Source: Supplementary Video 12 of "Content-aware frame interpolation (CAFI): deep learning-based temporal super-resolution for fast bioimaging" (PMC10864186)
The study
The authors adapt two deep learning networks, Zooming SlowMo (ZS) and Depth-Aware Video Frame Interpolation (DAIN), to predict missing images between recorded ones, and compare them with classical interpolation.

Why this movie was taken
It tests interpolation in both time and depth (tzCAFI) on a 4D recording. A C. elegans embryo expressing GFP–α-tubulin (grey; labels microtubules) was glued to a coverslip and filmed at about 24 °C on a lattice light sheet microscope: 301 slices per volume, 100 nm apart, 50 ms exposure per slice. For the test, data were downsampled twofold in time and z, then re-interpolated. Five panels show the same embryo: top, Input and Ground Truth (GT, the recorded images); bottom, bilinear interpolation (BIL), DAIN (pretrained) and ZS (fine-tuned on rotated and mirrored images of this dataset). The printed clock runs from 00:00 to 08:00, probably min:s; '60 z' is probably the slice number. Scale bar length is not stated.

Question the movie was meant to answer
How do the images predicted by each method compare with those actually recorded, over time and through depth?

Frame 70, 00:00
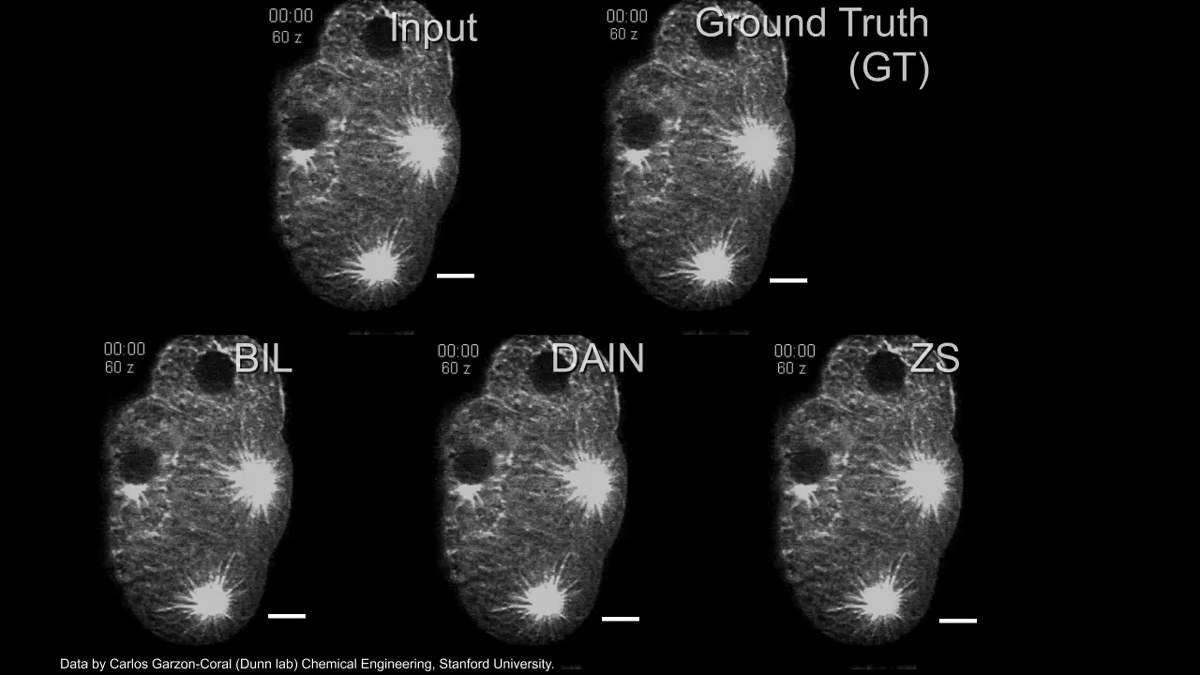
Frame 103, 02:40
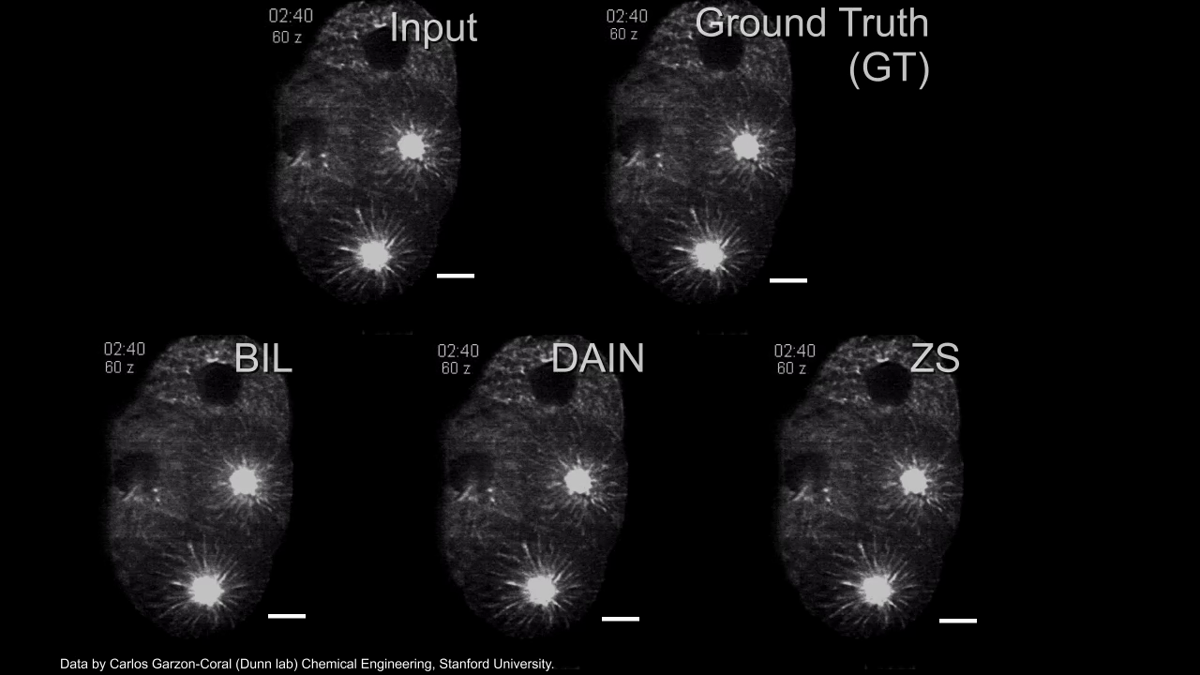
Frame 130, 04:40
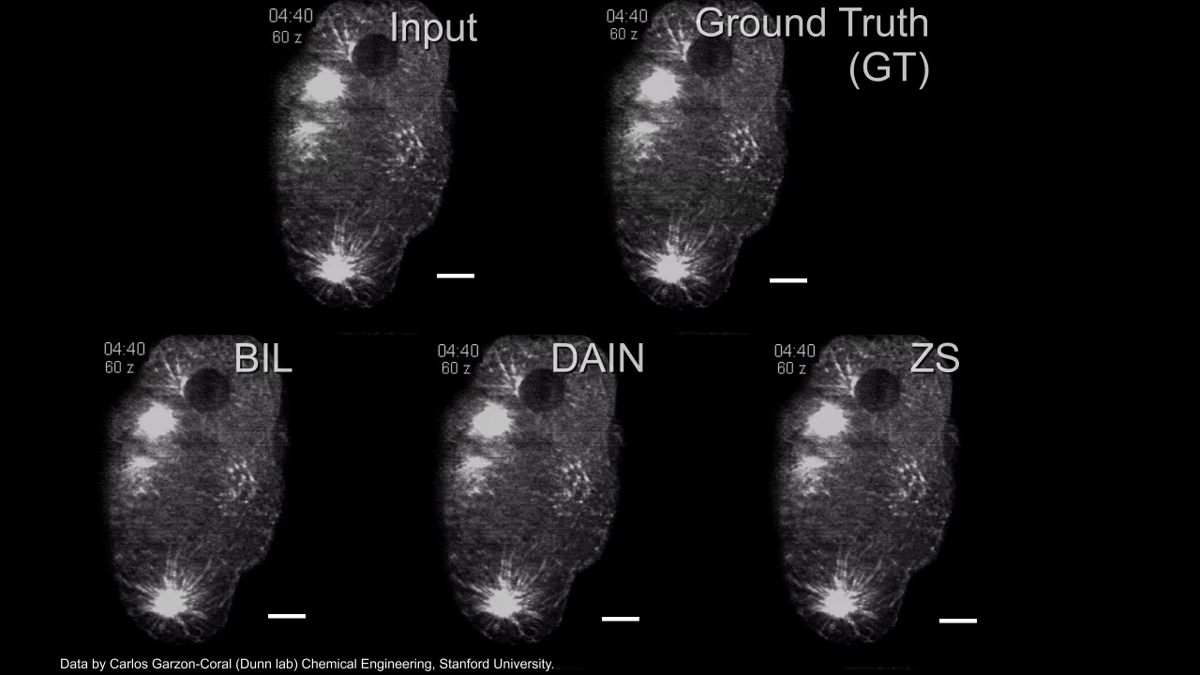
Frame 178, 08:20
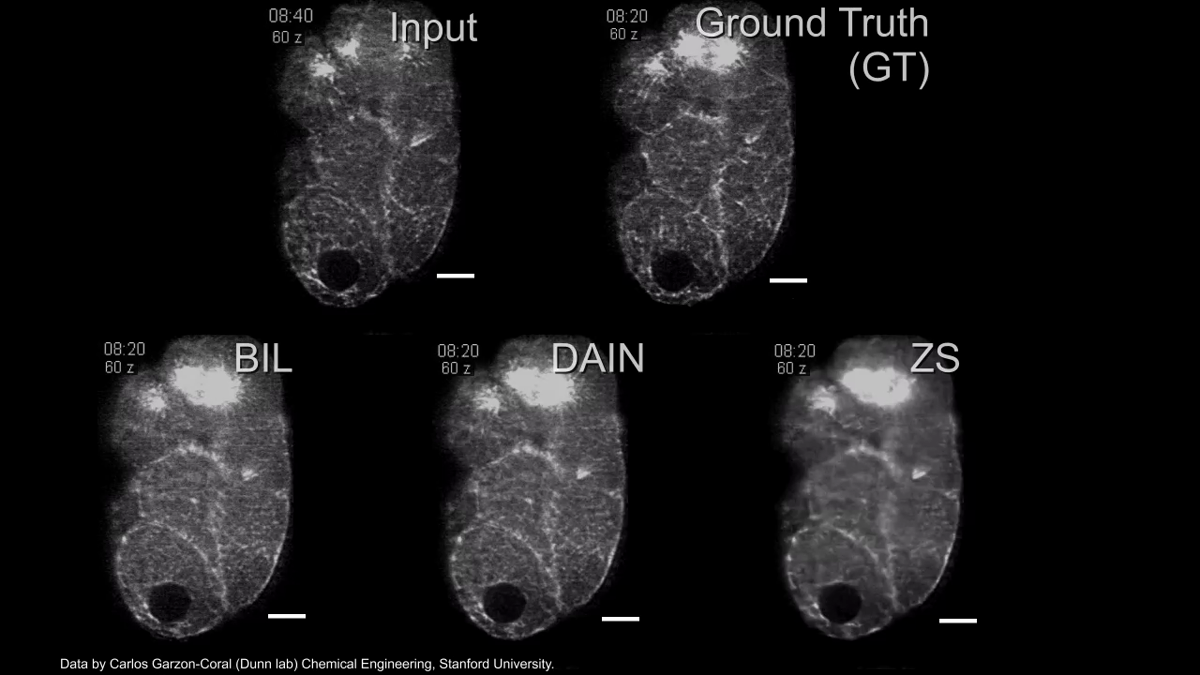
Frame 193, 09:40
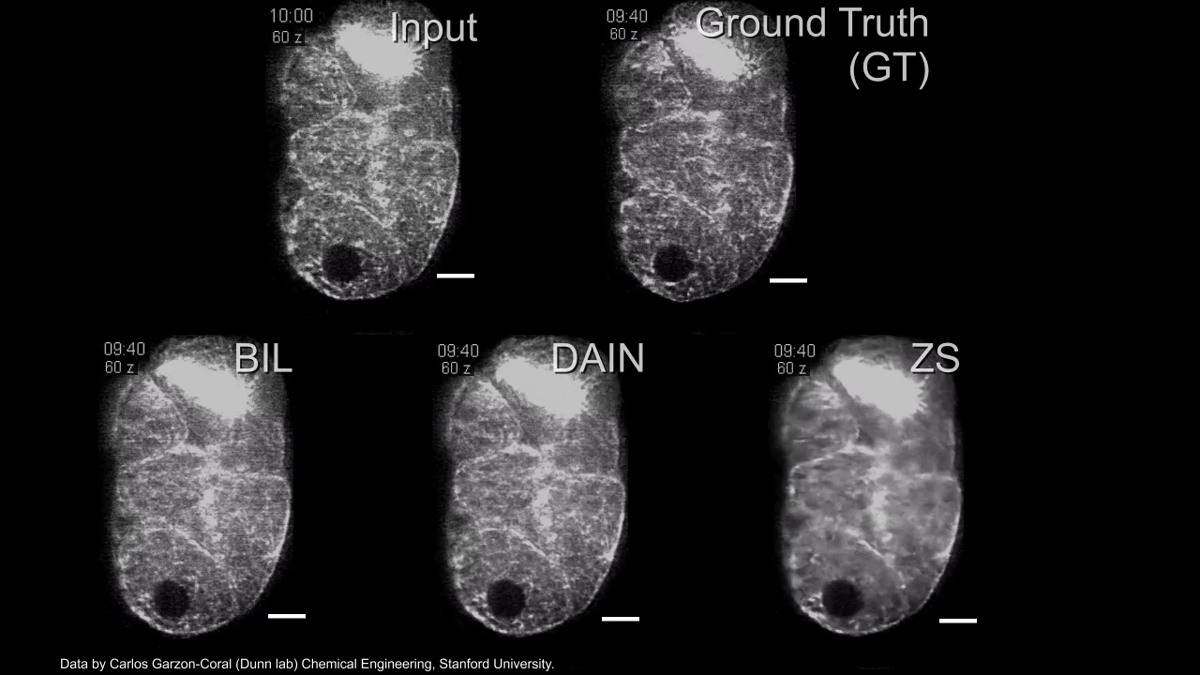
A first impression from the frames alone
AB-lineage cells seem to grow much larger asters before mitosis than EMS and P2 do. Seen: at 00:00-02:00 both AB cells carry large, filled asters with long fibres, and the depth sweep in the summary shows their nuclei still intact at 00:00. EMS has only a small focus against its nucleus (00:00-02:00), and its first aster after breakdown is a thin star (04:00). P2 has only compact foci beside its nucleus at 05:40-07:40, within a minute or two of losing it. AB granddaughters again show strong asters beside intact nuclei (12:20-14:00). Established: early blastomeres differ in cell-cycle timing and in levels of mitotic regulators, and centrosomes mature before mitosis. Inference: AB-lineage cells may mature their centrosomes more, or earlier relative to breakdown, than the P1 lineage does. One slice may miss the full EMS and P2 asters, and display brightness varies.

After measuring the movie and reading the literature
Early-dividing worm cells simply show asters first
In one four-cell worm embryo the two AB cells have much larger microtubule asters than the EMS cell when filming starts, but EMS is then about three minutes further from division, and the stage-matched comparison that a lineage difference needs cannot be made from this movie.

First, what cannot be done. The claim needs aster volumes aligned to nuclear breakdown in each cell, free of saturation. The movie gives depth only at its first time point; everything later is one slice of one embryo. None of the EMS or P2 asters can be measured through depth just before breakdown. Cell names are inferred from position and division order.

What is seen. At the start, 4 of 4 AB asters are larger than 2 of 2 EMS asters, with both AB nuclei still dark. Peak slice areas are 1424 and 1612 px for ABp, 927 and 994 for ABa, and 191 and 159 for EMS. The closing depth sweep that shows this is the first volume despite its 16:00 label, and the second time pass is the first played backwards. So the contrast at that moment is real and not a missed plane.

Why it does not establish a lineage difference. EMS loses its nucleus only at about 02:40-03:20 and P2 at about 07:40-08:20, so these cells are at different stages. The slice also moves relative to the cells: the ABp aster reads 1420, 85, 410 and 1483 px at successive 20 s steps.

P2 gives mixed evidence. One of its two asters, at one cleaned time point (05:20, nucleus intact), covers 979 px, close to ABa's 878 and below ABp's 1453. It drops to 286 in the slice by 06:40. But the other aster stays at 313-499 px, and near-ceiling area is 365 px against 783 and 1272 for AB, under a different display gain. The statement that P2 has only compact foci is thus too strong, but equality with AB is not shown.

EMS favours the reader. Its visible focus is 31-149 px before breakdown and rises afterwards. This could be late growth, or a slice grazing one of two centrosomes. The late AB stars add little: they reach 245-755 px, their breakdown is not timed, and a third star is of uncertain lineage.

Known context. The nearest paper opened, PMC6684319, already says that ABa and ABp divide together before EMS and P2 and that ABp has relatively large centrosomes end-on to the coverslip. PLK-1 enrichment in AB and scaling with cell size are also known. The source paper's figures of this dataset, S10-S13 and Extended Data Fig. 2, concern interpolation quality only.

Verdict. A real difference at one clock time, mostly explained by staging; cause at matched stage untested.

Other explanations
1. Size scaling: larger cells have larger centrosomes (about 45% that it contributes; compatible with the above). For: established by Decker 2011 as cited in PMC13448692; ABp > ABa > P2 left aster; lower near-ceiling area in P2. Against: P2's right aster reaches 979 px once. Cell volumes not measured.
2. AB lineage matures centrosomes more, or earlier relative to breakdown (about 15%). For: PLK-1 is enriched in AB over P1 (PMC7859328); EMS small before breakdown in the slice; P2's left aster small. Against: 1 of 2 P2 asters. Untested: aligned 3D size, pericentriolar marker.
3. EMS alone grows late (about 10%; overlaps rival 2). For: the four EMS slices. Against: same slice limit, one embryo.
4. Display scaling alone (under 5%) for the t=0 contrast: same volume, same threshold. It remains a problem for comparing P2 at 05:20 with AB at 00:00.

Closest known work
Nearest: PMC6684319 (opened, passages). Same cells: ABa and ABp divide in synchrony before EMS and P2, with ABp centrosomes relatively large and end-on to the coverslip. It measures PCM in ABp aligned to breakdown; the passages read give no aligned comparison with EMS or P2. That comparison is all that would be new, and this movie does not supply it.
PMC7859328 (opened, passages): PLK-1 enriched in AB, promoting mitotic entry; two-cell stage, not aster size.
PMC7255879 (opened, full): CYB-3 higher in AB than P1 and in EMS than P2; fixed, no asters.
PMC13448692 (opened, passages): spindle atlas by lineage from 2 to 64 cells, aligned to anaphase; cites Decker 2011 for centrosome scaling with cell size; passages read do not give prophase aster size.
Not read: PMC6891102 (not in collection); Decker 2011 (not found).

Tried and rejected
Matching later slices to the t=0 volume to follow drift: correlations fell to 0.66-0.80 and depths jumped, so not used beyond 00:20. Automatic tracking of the EMS nucleus drifted to the cell edge after about 02:00; breakdown judged by eye. GT-panel counts for P2's right aster include lettering; replaced by a five-panel median, only on frames where all panels show the recorded image. Second time pass rejected as a repeat: it is the first reversed. Total 3D aster content not attempted: clipped cores, depth only at t=0. Clock labels differ between panels at some steps, adding 20-40 s uncertainty to P2 breakdown.

